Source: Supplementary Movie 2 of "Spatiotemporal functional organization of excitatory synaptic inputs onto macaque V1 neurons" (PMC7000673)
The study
The authors use two-photon imaging in awake, fixating rhesus macaques to record glutamate signals on dendrites of sparsely labelled neurons in the superficial layers of primary visual cortex (V1) while the animal views drifting gratings and colour patches.

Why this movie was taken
It is a second example of the raw recordings. Neurons express the glutamate sensor SF-iGluSnFR.A184S (AAV, hSyn promoter), which brightens when glutamate reaches it. Depth 105 µm, day 88 after infection; these match the basal dendrites of an example neuron in the paper, probably the same cell. Single greyscale panel; the square at top left shows the visual stimulus. As stated for Movie 1, and presumably the same here, frames are differences from baseline averaged over 21 trials, with stimuli lasting 0.5 s and 1 s between them (the Methods say 0.5 s between). Printed clock 0.125 to 15.000 s, about 0.125 s per frame. Scale bar 20 µm.

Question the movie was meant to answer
Where and when, if at all, does the glutamate signal change in this field as different visual stimuli are shown?

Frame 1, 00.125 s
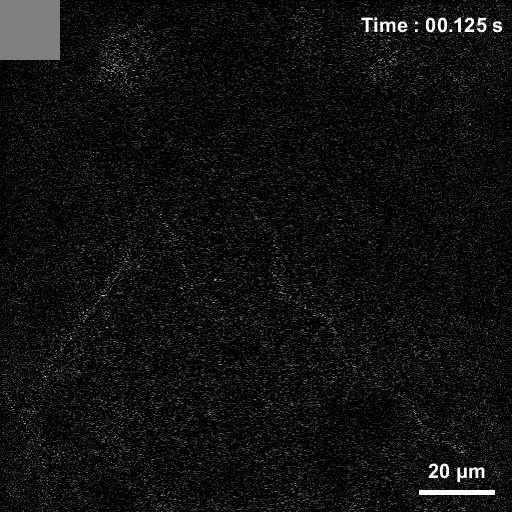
A V1 neuron in the superficial layers collects its excitatory input on thin, spine-bearing basal dendrites, where axons from the thalamus, neighbouring V1 cells and other cortical areas release glutamate. From other work, individual inputs can each prefer a particular orientation, direction or colour, and the neuron sums them into its own output. SF-iGluSnFR sits on the outer membrane and brightens when glutamate binds, so it reports transmitter arriving at a patch of dendrite rather than the neuron's own spiking. Drifting gratings and colour patches will test which stretches of dendrite receive input for which stimulus, and whether similar inputs lie together.

For now the screen is blank grey and the dendrites show no clear stimulus-driven release. One long, thin process descends obliquely on one side and another winds away on the other, with fainter fragments between them, all barely above background and with no sustained hotspot. Because these are differences from baseline, that faint outline may reflect residual spontaneous glutamate or simply greater photon noise where the sensor is dense; isolated bright specks cannot be called synaptic events. Two diffuse patches far from these branches are probably out-of-focus labelled structures, perhaps cell bodies, but this frame cannot identify them.

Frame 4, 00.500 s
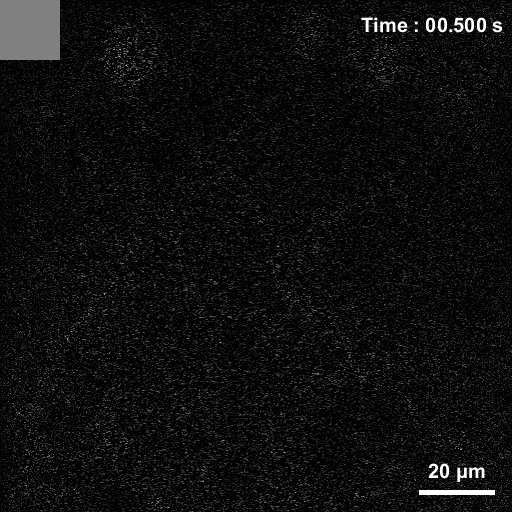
The dendrites seem to be settling toward their resting glutamate level while the screen stays blank. Both long branches are traceable through 0.250 s, then break into fragments by 0.375 s and nearly merge with background at 0.500 s, with only a short stretch of the oblique branch still discernible. The fading runs along whole branches rather than at single spots, so it does not look like one synapse switching off.

Glutamate left from earlier stimuli is probably being cleared by astrocyte transporters and unbinding from the sensor; the A184S variant is known to release glutamate slowly. The noise in these four frames is mutually opposed, as it would be if their own average were the baseline. Zero is therefore the mean of this half second, not a true resting level, and the early outline means only that glutamate starts above that mean. The two diffuse patches hold steady while the branches fade, which suits noise from bright labelled structures. No stimulus-evoked release has appeared, so this half second is what later responses are measured against.

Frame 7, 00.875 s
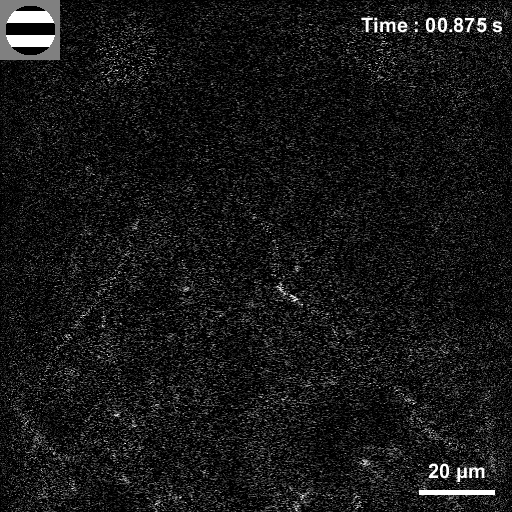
Axons driven by the horizontal grating are probably now releasing glutamate close to this neuron's dendrites, most strongly along one short stretch. The winding branch brightens where it bends, over about 8 µm, in the first grating frame (0.625 s). It strengthens by 0.750 s and remains the strongest site on the branches at 0.875 s. V1 input typically arrives within some tens of milliseconds, so a response within one 0.125 s frame is plausible.

A weaker haze and scattered small spots rise with the grating across the tissue around the branches, so many axons nearby are probably active too, sensed by out-of-focus labelled processes. The distal part of the winding branch and the long oblique branch also emerge, but the oblique one is clearest at 0.750 s and weaker at 0.875 s. The branches hold their positions, so tissue shift does not explain the rise.

The stretch contains two peaks about 4-5 µm apart, which suggests more than one group of inputs. With A184S, signals in living cortex correlate over 3.6 µm, a volume holding roughly 30 glutamatergic synapses, and a nearby axon that makes no contact can contribute (PMC10250197). Whether the stretch prefers this orientation requires other gratings.

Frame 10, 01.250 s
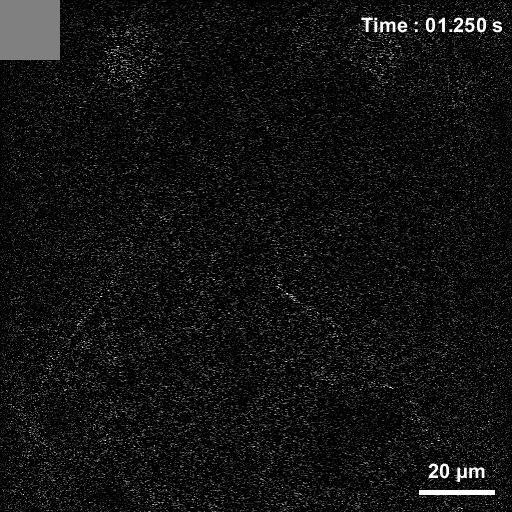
Grating-driven release onto the hotspot is probably ending, leaving its glutamate signal to decay. The short stretch of the winding branch stays the strongest site through the last grating frame (1.000 s), is still clear in the first blank frame (1.125 s) and is much weaker by 1.250 s. Cortical response delay and slow unbinding of glutamate from A184S could account for this lag. Continued release after grating offset is also possible, so the tail does not measure how long the axons kept firing.

The distal winding branch also persists into the blank, then thins to fragments. The oblique branch is still traceable at 1.125 s, so its apparent fading at 0.875 s was not the end of its signal. Several small spots away from these branches, perhaps spines or other dendrites, are lost sooner, largely by 1.125 s. The two diffuse patches persist, so they do not follow the stimulus.

The hotspot's rise and fall with the grating strengthens the case for evoked input, but its orientation preference remains untested.

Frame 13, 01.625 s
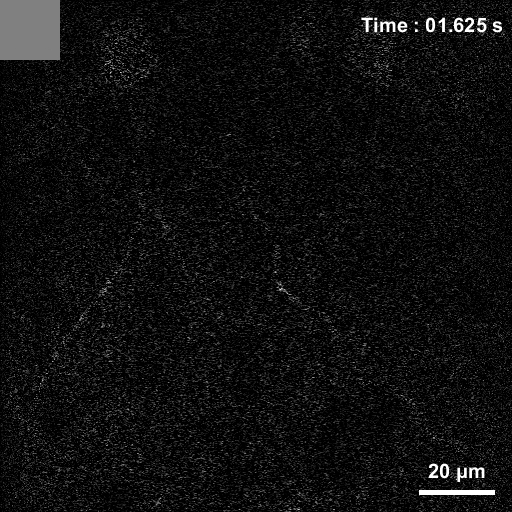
The hotspot finishes decaying after the grating, as expected if its axons have stopped firing and A184S is losing its last glutamate. That stretch of the winding branch is down to thin fragments at 1.375 and 1.500 s, as are the other branches.

At 1.625 s, with the screen still blank, the oblique branch and the winding branch around its bend become clearer together. No synapses have restarted: the movie jumps here to a separate trial average. Frames from 0.625 to 1.500 s share part of their noise, as frames sharing one baseline should, whereas 1.625 s shares none with them. So 1.500 and 1.625 s are not continuous in the animal.

The outline at 1.625 s probably shows residual glutamate from whatever stimuli came before these trials. Mixing many stimuli would explain why it runs along both branches rather than marking a few spots. The opening half second fell steeply and then levelled, much as the signal did in the half second after this grating, which suits a gap of 0.5 s between stimuli better than 1 s. If so, this outline should fade within two or three frames.

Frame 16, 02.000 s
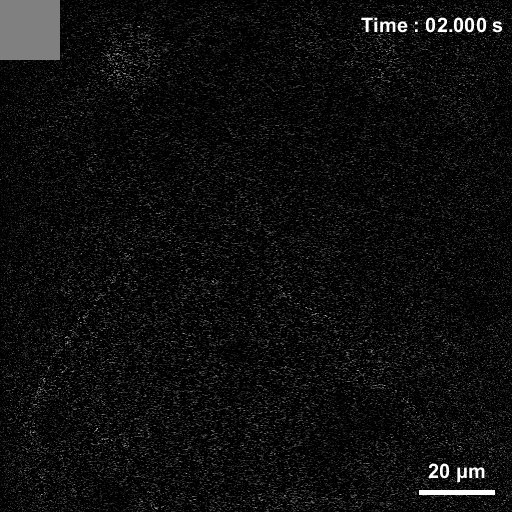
The dendrites settle into the low glutamate state before the next stimulus, as the last note predicted. With the screen still blank, both long branches are traceable but dimmer at 1.750 s, along with a fainter process between them. By 1.875 s they are nearly lost, and at 2.000 s only the lower oblique branch and scraps of the winding branch remain, too weak to count as renewed release.

This repeats the opening 0.5 s, as it should if each trial average opens with glutamate still clearing after other stimuli. These four frames set their own baseline, so their average is zero by construction; only the fall within them carries information. The bend drops along with the rest of the branch, and it is too close to noise here to compare its decay with that of the grating-evoked hotspot.

Taken together, the frames so far also show a faint stem running from one diffuse patch and dividing into the two long branches. That patch is therefore probably this neuron's own cell body, lying out of focus, and the branches its basal dendrites.

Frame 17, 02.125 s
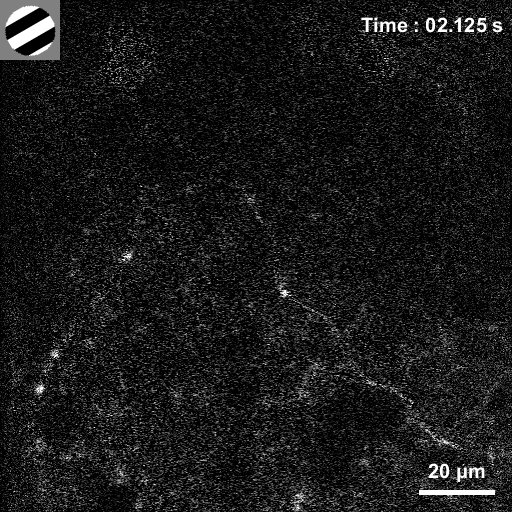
Axons driven by the new oblique grating are probably now releasing glutamate at several separate sites along the dendrites. From the nearly silent field at 2.000 s, the oblique branch gains three compact spots, each about 2-3 µm across; two lie about 10 µm apart and the third some 30-40 µm nearer the cell body, while the shaft between stays faint. The winding branch lights up at one spot at its bend and along its distal length. Spots this small suit tight groups of synapses or single strong ones blurred by spreading glutamate; the longer distal signal could be many inputs.

A weaker haze also rises across the tissue around the branches, sparing rounded dark areas. It probably comes from out-of-focus labelled processes sensing broad release, with the gaps perhaps unlabelled cell bodies or vessels.

Tissue shift would not readily light discrete spots just as the grating appears. The bend is now more than three times brighter than in the blank frame at 1.625 s, so this is a real response, and it falls on the stretch the horizontal grating also drove. Later grating frames must show whether these sites persist.

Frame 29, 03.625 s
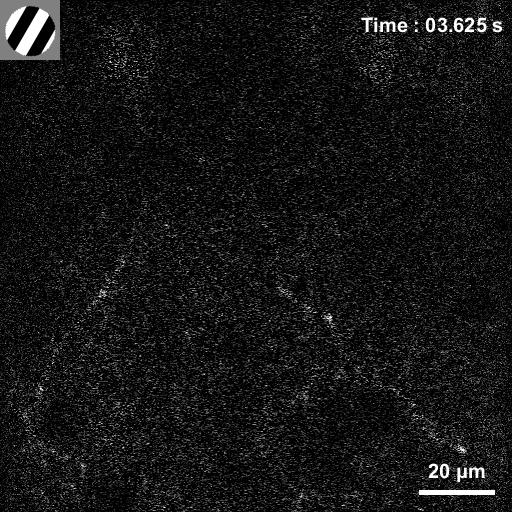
Different axons probably drive this neuron's dendrites as the grating orientation changes, so release moves to other stretches. During the shallow oblique grating, the three spots on the oblique branch persist and the shaft between them fills in by 2.375 s, as more inputs join or glutamate spreads. The bend of the winding branch strengthens too. In the first blank frame (2.625 s) the broad haze has lost about half its signal, while the bend and the three spots keep roughly 60-80% of theirs; all are down to about a quarter to a third, or less, by 2.750 s. Lingering release could explain this tail, but glutamate sensors can also slow it by holding glutamate and delaying its uptake (PMC7255799).

In the first frame of the steeper grating, the bend and two of the three spots are weak. Signal instead appears mid-shaft on the oblique branch, at a spot about 14 µm beyond the bend and at the distal end of the winding branch. The lowest spot on the oblique branch responds again, at roughly 40% of its earlier strength, so its inputs may cover both orientations. Tissue drift is unlikely, since the branches hold their positions to within about 0.3 µm, but the new sites need later frames to confirm them.

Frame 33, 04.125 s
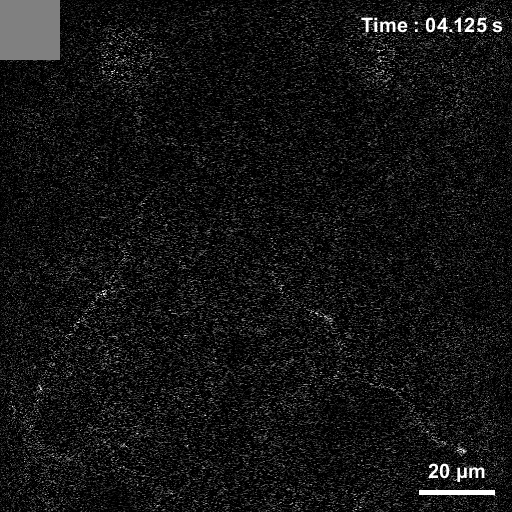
Axons tuned to the steeper grating probably keep releasing glutamate at the new sites, confirming them as a largely different set of active inputs. The mid-shaft spot on the oblique branch, the spot beyond the bend and the tip of the winding branch all persist through 4.000 s. The overlap with the shallower grating is partial: the lowest spot on the oblique branch stays active at about half its earlier strength and the bend gives a weaker response, while the other two oblique spots barely stand out. From 3.750 s the shafts between them light up too, and by 3.875 s a thin process is traceable diverging from the upper oblique branch. More inputs joining or glutamate spreading would explain this, so these weaker stretches need not each contain a strong synapse.

In the first blank frame the three new sites fall to about 55-65% of their level during the grating, leaving outlines of both branches. That is close to the fall after the shallow oblique grating, so one shared process, clearance plus slow release of glutamate by the sensor, could set both tails. The two diffuse patches still do not follow the stimulus.

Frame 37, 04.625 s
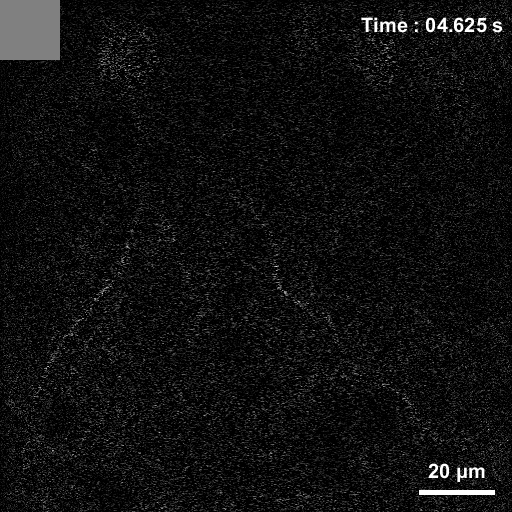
Axons driven by the steeper grating have probably stopped releasing extra glutamate, and the dendrites lose the local pattern it left. Through the continuing blank, the mid-shaft spot on the oblique branch and the spot beyond the bend sink into their shafts by about 4.250 s. The winding branch's tip lasts slightly longer and no longer stands out by 4.375 s. Clearance and sensor unbinding can explain this loss.

What remains is a thin outline along the oblique branch, still traceable at 4.500 s. At 4.625 s the winding branch becomes clearer around its bend, without the other compact sites seen during the grating. This frame opens the next trial average, whose noise is unrelated to that of the frame before, so the bend's return is not renewed input following the steeper grating. It is better read as glutamate left by the mixed stimuli that preceded those trials, strongest where the dendrite often receives input or carries most sensor.

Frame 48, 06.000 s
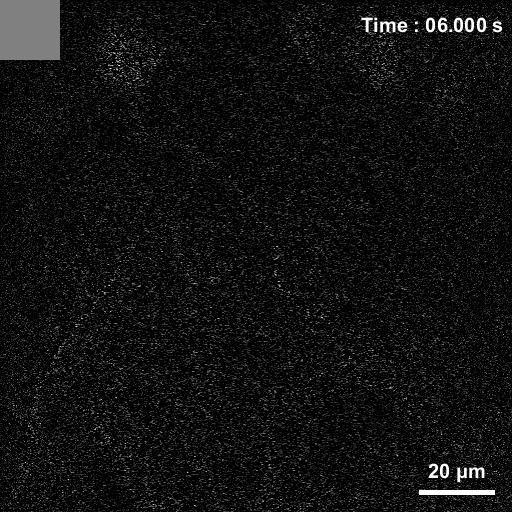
Axons driven by the vertical grating probably release glutamate mainly at two sites already used during the steeper oblique grating, suggesting that their inputs respond across neighbouring orientations, or that inputs with similar preferences converge there. From a nearly silent field at 4.875 s, the spot beyond the bend and the one at the winding branch's tip appear in the first grating frame (5.125 s) and strengthen by 5.375 s, when the shaft leading to the tip also fills in. By 5.500 s this shaft has weakened while the two spots stay bright.

The oblique branch responds less, at a weak mid-shaft spot that holds to the last grating frame. It lies about 7 µm beyond the site the steeper grating drove, which is now almost silent, so different inputs probably serve the two orientations there. The bend, prominent during shallower gratings, is silent too, although a weak spot appears about 5 µm before it. Tuning therefore differs along one branch over distances of several micrometres.

The two main spots keep roughly 65-70% of their signal in the first blank frame and about a third by 5.750 s, and sink into faint scraps by 6.000 s.

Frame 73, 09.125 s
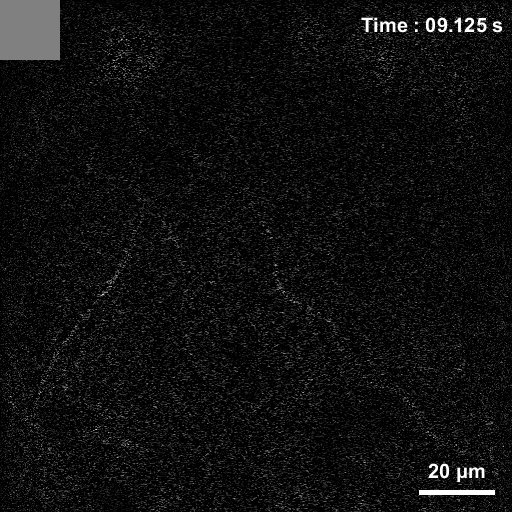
Axons preferring different orientations probably reach the winding branch within a few micrometres of each other. A steep grating tilted to the other side of vertical, from 6.625 s, drives one dominant spot about 5-6 µm before the bend. It is bright in the first frame, holds through 7.000 s, keeps about half its signal at 7.125 s and fades over the next two frames. The rest of the field responds weakly, with one faint spot on the oblique branch; the bend itself and the stretch beyond it are silent.

The shallower grating from 8.125 s keeps that spot at less than half strength and recruits another about 3 µm beyond the bend, near one of the two peaks the horizontal grating drove. This second spot appears by 8.250 s, stays bright at 8.625 s and leaves a trace at 8.875 s. The two sites lie about 9 µm apart, far more than any tissue movement, so their different responses suggest separately tuned inputs, one favouring steep and one near-horizontal orientations.

A stem below one diffuse patch is visible at 8.125-8.625 s, again suggesting this neuron's cell body. At 9.125 s a new trial average opens, so the even outlines there are residual glutamate, not renewed input.

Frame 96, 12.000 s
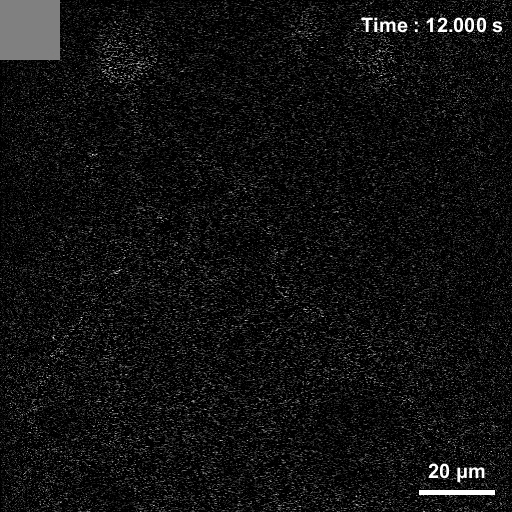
Axons driven by plain coloured patches probably release glutamate as focally as those driven by gratings. The yellow patch, from 9.625 s, at once lights two spots on the oblique branch about 33 µm apart, the winding branch's bend and a weaker spot about 20 µm before it. These spots fall near ones the shallow oblique grating used, so a grating is not needed to drive input there. After offset the lower oblique spot drops to about 40% in one frame while the upper keeps most of its signal, and a short stretch between them brightens only at 10.125-10.250 s. That late rise suggests inputs answering the patch's removal.

The cyan patch, from 11.125 s, drives a different spot mid-shaft on the oblique branch, comparable to but not stronger than the shallow oblique grating's spots. By 11.375 s two neighbours within about 9 µm and another about 21 µm farther along join it, and the winding branch gains two spots before its bend. The slower sites may be later inputs or spreading glutamate rather than a relay along the dendrite. At 11.625 s most spots weaken, though the farther of the two neighbours holds its level; by 11.875 s only outlines remain.

The patches differ in colour and perhaps brightness, and both have edges, so neither response can be called colour-selective.

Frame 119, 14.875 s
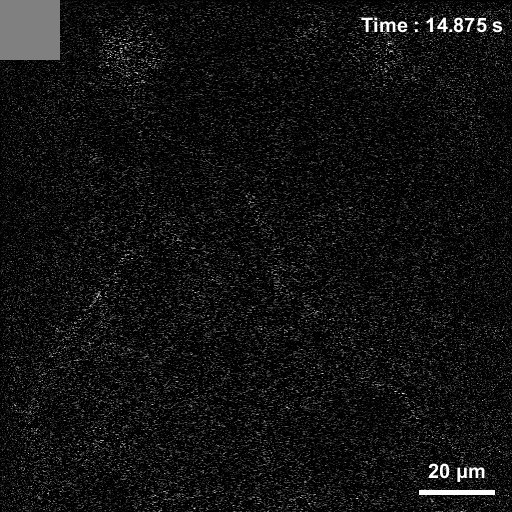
Axons driven by surfaces of different colour and brightness probably reach partly separate sites on these dendrites. The magenta patch, from 12.625 s, lights one main spot on the upper oblique branch with weaker ones farther down it and near the winding branch's tip. The brightest site nearby lies about 6 µm beside the oblique branch rather than on it, so it may belong to a spine-bearing process of another labelled cell or one out of view.

The black disc, from 14.125 s, lights a stretch about 5 µm long just before the winding branch's bend, with spots on the oblique branch, distal winding branch and thin process between them. Darkening or an edge alone can therefore recruit input without colour or a grating. The oblique branch's lower shaft fills in by 14.375 s, and haze rises around it.

After offset the disc's main oblique spot is gone by 14.875 s. A new spot about 5 µm farther along, silent throughout the disc, appears at 14.625 s and brightens through 14.875 s. It coincides with the main cyan site. Removing a black disc brightens that part of the screen, so inputs preferring light increments probably release glutamate there, and the cyan response may partly be a brightness response. The haze also fades more slowly than after most gratings, as offset-driven release would predict.

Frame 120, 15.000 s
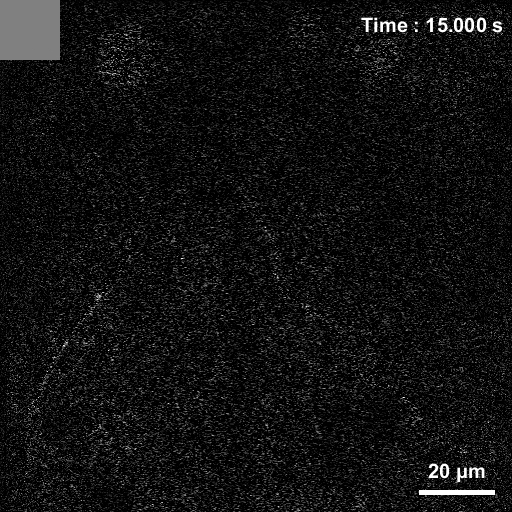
Axons answering the disc's removal are probably still releasing glutamate onto the oblique branch. The mid-shaft spot that appeared after offset is at its brightest now, at 15.000 s, half a second into the blank, and stands out from a thin even line below it. The sites the disc itself drove have faded to low levels, so this is not their slow clearance: a spot that was silent during the disc has risen over four frames. Because removing a black disc is a brightening, light-preferring inputs are the likely source, though the movie ends before the response can be seen to decline.

Across all ten stimuli, glutamate rose within about a frame of onset at compact sites that shifted with the stimulus, then mostly fell to about a third within two blank frames. This suggests that differently tuned axons release glutamate along different stretches of the same dendrites. The diffuse patches never follow the stimuli clearly; the one joined by a stem to both branches is probably the cell body. Averaged frames cannot count synapses, and one average per stimulus cannot establish tuning.

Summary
A V1 neuron receives glutamate from many axons along its thin basal dendrites, which here run from an out-of-focus body, probably its own soma. SF-iGluSnFR on its membrane shows where transmitter arrives, not whether the neuron fires. The movie joins ten separate trial averages of 1.5 s, each measured against its own first four blank frames. At stimulus onset glutamate rose within about one frame at compact sites 2-3 µm across, mostly falling to about a third two frames after offset.

The sites shifted with the stimulus. The horizontal grating (0.625-1.0 s) drove the winding branch's bend. The shallow oblique grating (from 2.125 s), the strongest stimulus, drove the bend and three spots on the oblique branch. Steeper and vertical gratings (from 3.625 and 5.125 s) drove a spot 14 µm beyond the bend and the branch's tip, with different mid-shaft spots on the oblique branch. The two gratings tilted the other way (from 6.625 and 8.125 s) drove a spot 5-6 µm before the bend; the shallower also drove one just past it. Yellow (from 9.625 s) drove the bend and two oblique spots, cyan (from 11.125 s) the oblique mid-shaft, magenta (from 12.625 s) the upper oblique branch and a site beside it, and black (from 14.125 s) a stretch before the bend and the oblique branch. Differently tuned axons probably release glutamate along different stretches of the same dendrites.

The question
The movie answers this well for where and when. Glutamate changes at compact dendritic sites, and more weakly as a haze around them, soon after every stimulus. Compare 2.000 with 2.125 s, 6.500 with 6.625 s, 9.500 with 9.625 s and 13.875 with 14.125 s. The branches hold position to within about 0.3 µm, so movement does not explain the shifting sites.

It does not establish tuning, trial reliability or synapse number: there is one average per stimulus. With A184S, signals in living cortex correlate over 3.6 µm, about 30 glutamatergic synapses, and a nearby unconnected axon can contribute (PMC10250197). Outlines in the first blank frame of each average (0.125, 1.625, 9.125 s) are probably glutamate left by mixed earlier stimuli. Their fall resembles the fall after offset, which suits a gap of 0.5 s between stimuli rather than 1 s.

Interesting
1. Inputs with different preferences lie within about 10 µm around the bend. The site 5-6 µm before it answered mainly the 6.625 s grating, the bend the 2.125 s grating and yellow, and the site 3 µm past it the horizontal and 8.125 s gratings. Sure of the separate positions, unsure of true tuning or contact. Test: repeat all stimuli in random order with a sensor confined to synapses, then electron microscopy.

2. An oblique-branch spot silent during the black disc rose from 14.625 s to the end, where cyan had acted. Inputs preferring brightening could explain both, so the cyan response may not be about colour. Fairly sure of the late rise, unsure of the cause. Test: a white disc, an isoluminant cyan patch and a longer blank.

3. Glutamate outlasts the same stimulus differently by site. One frame after yellow, the lower oblique spot kept about 40% of its signal and the upper almost 90%. Prolonged or offset-driven release, or slower uptake, could explain this; sensors can also delay uptake (PMC7255799). Moderately sure; test with faster sensors, single trials and local transporter block.

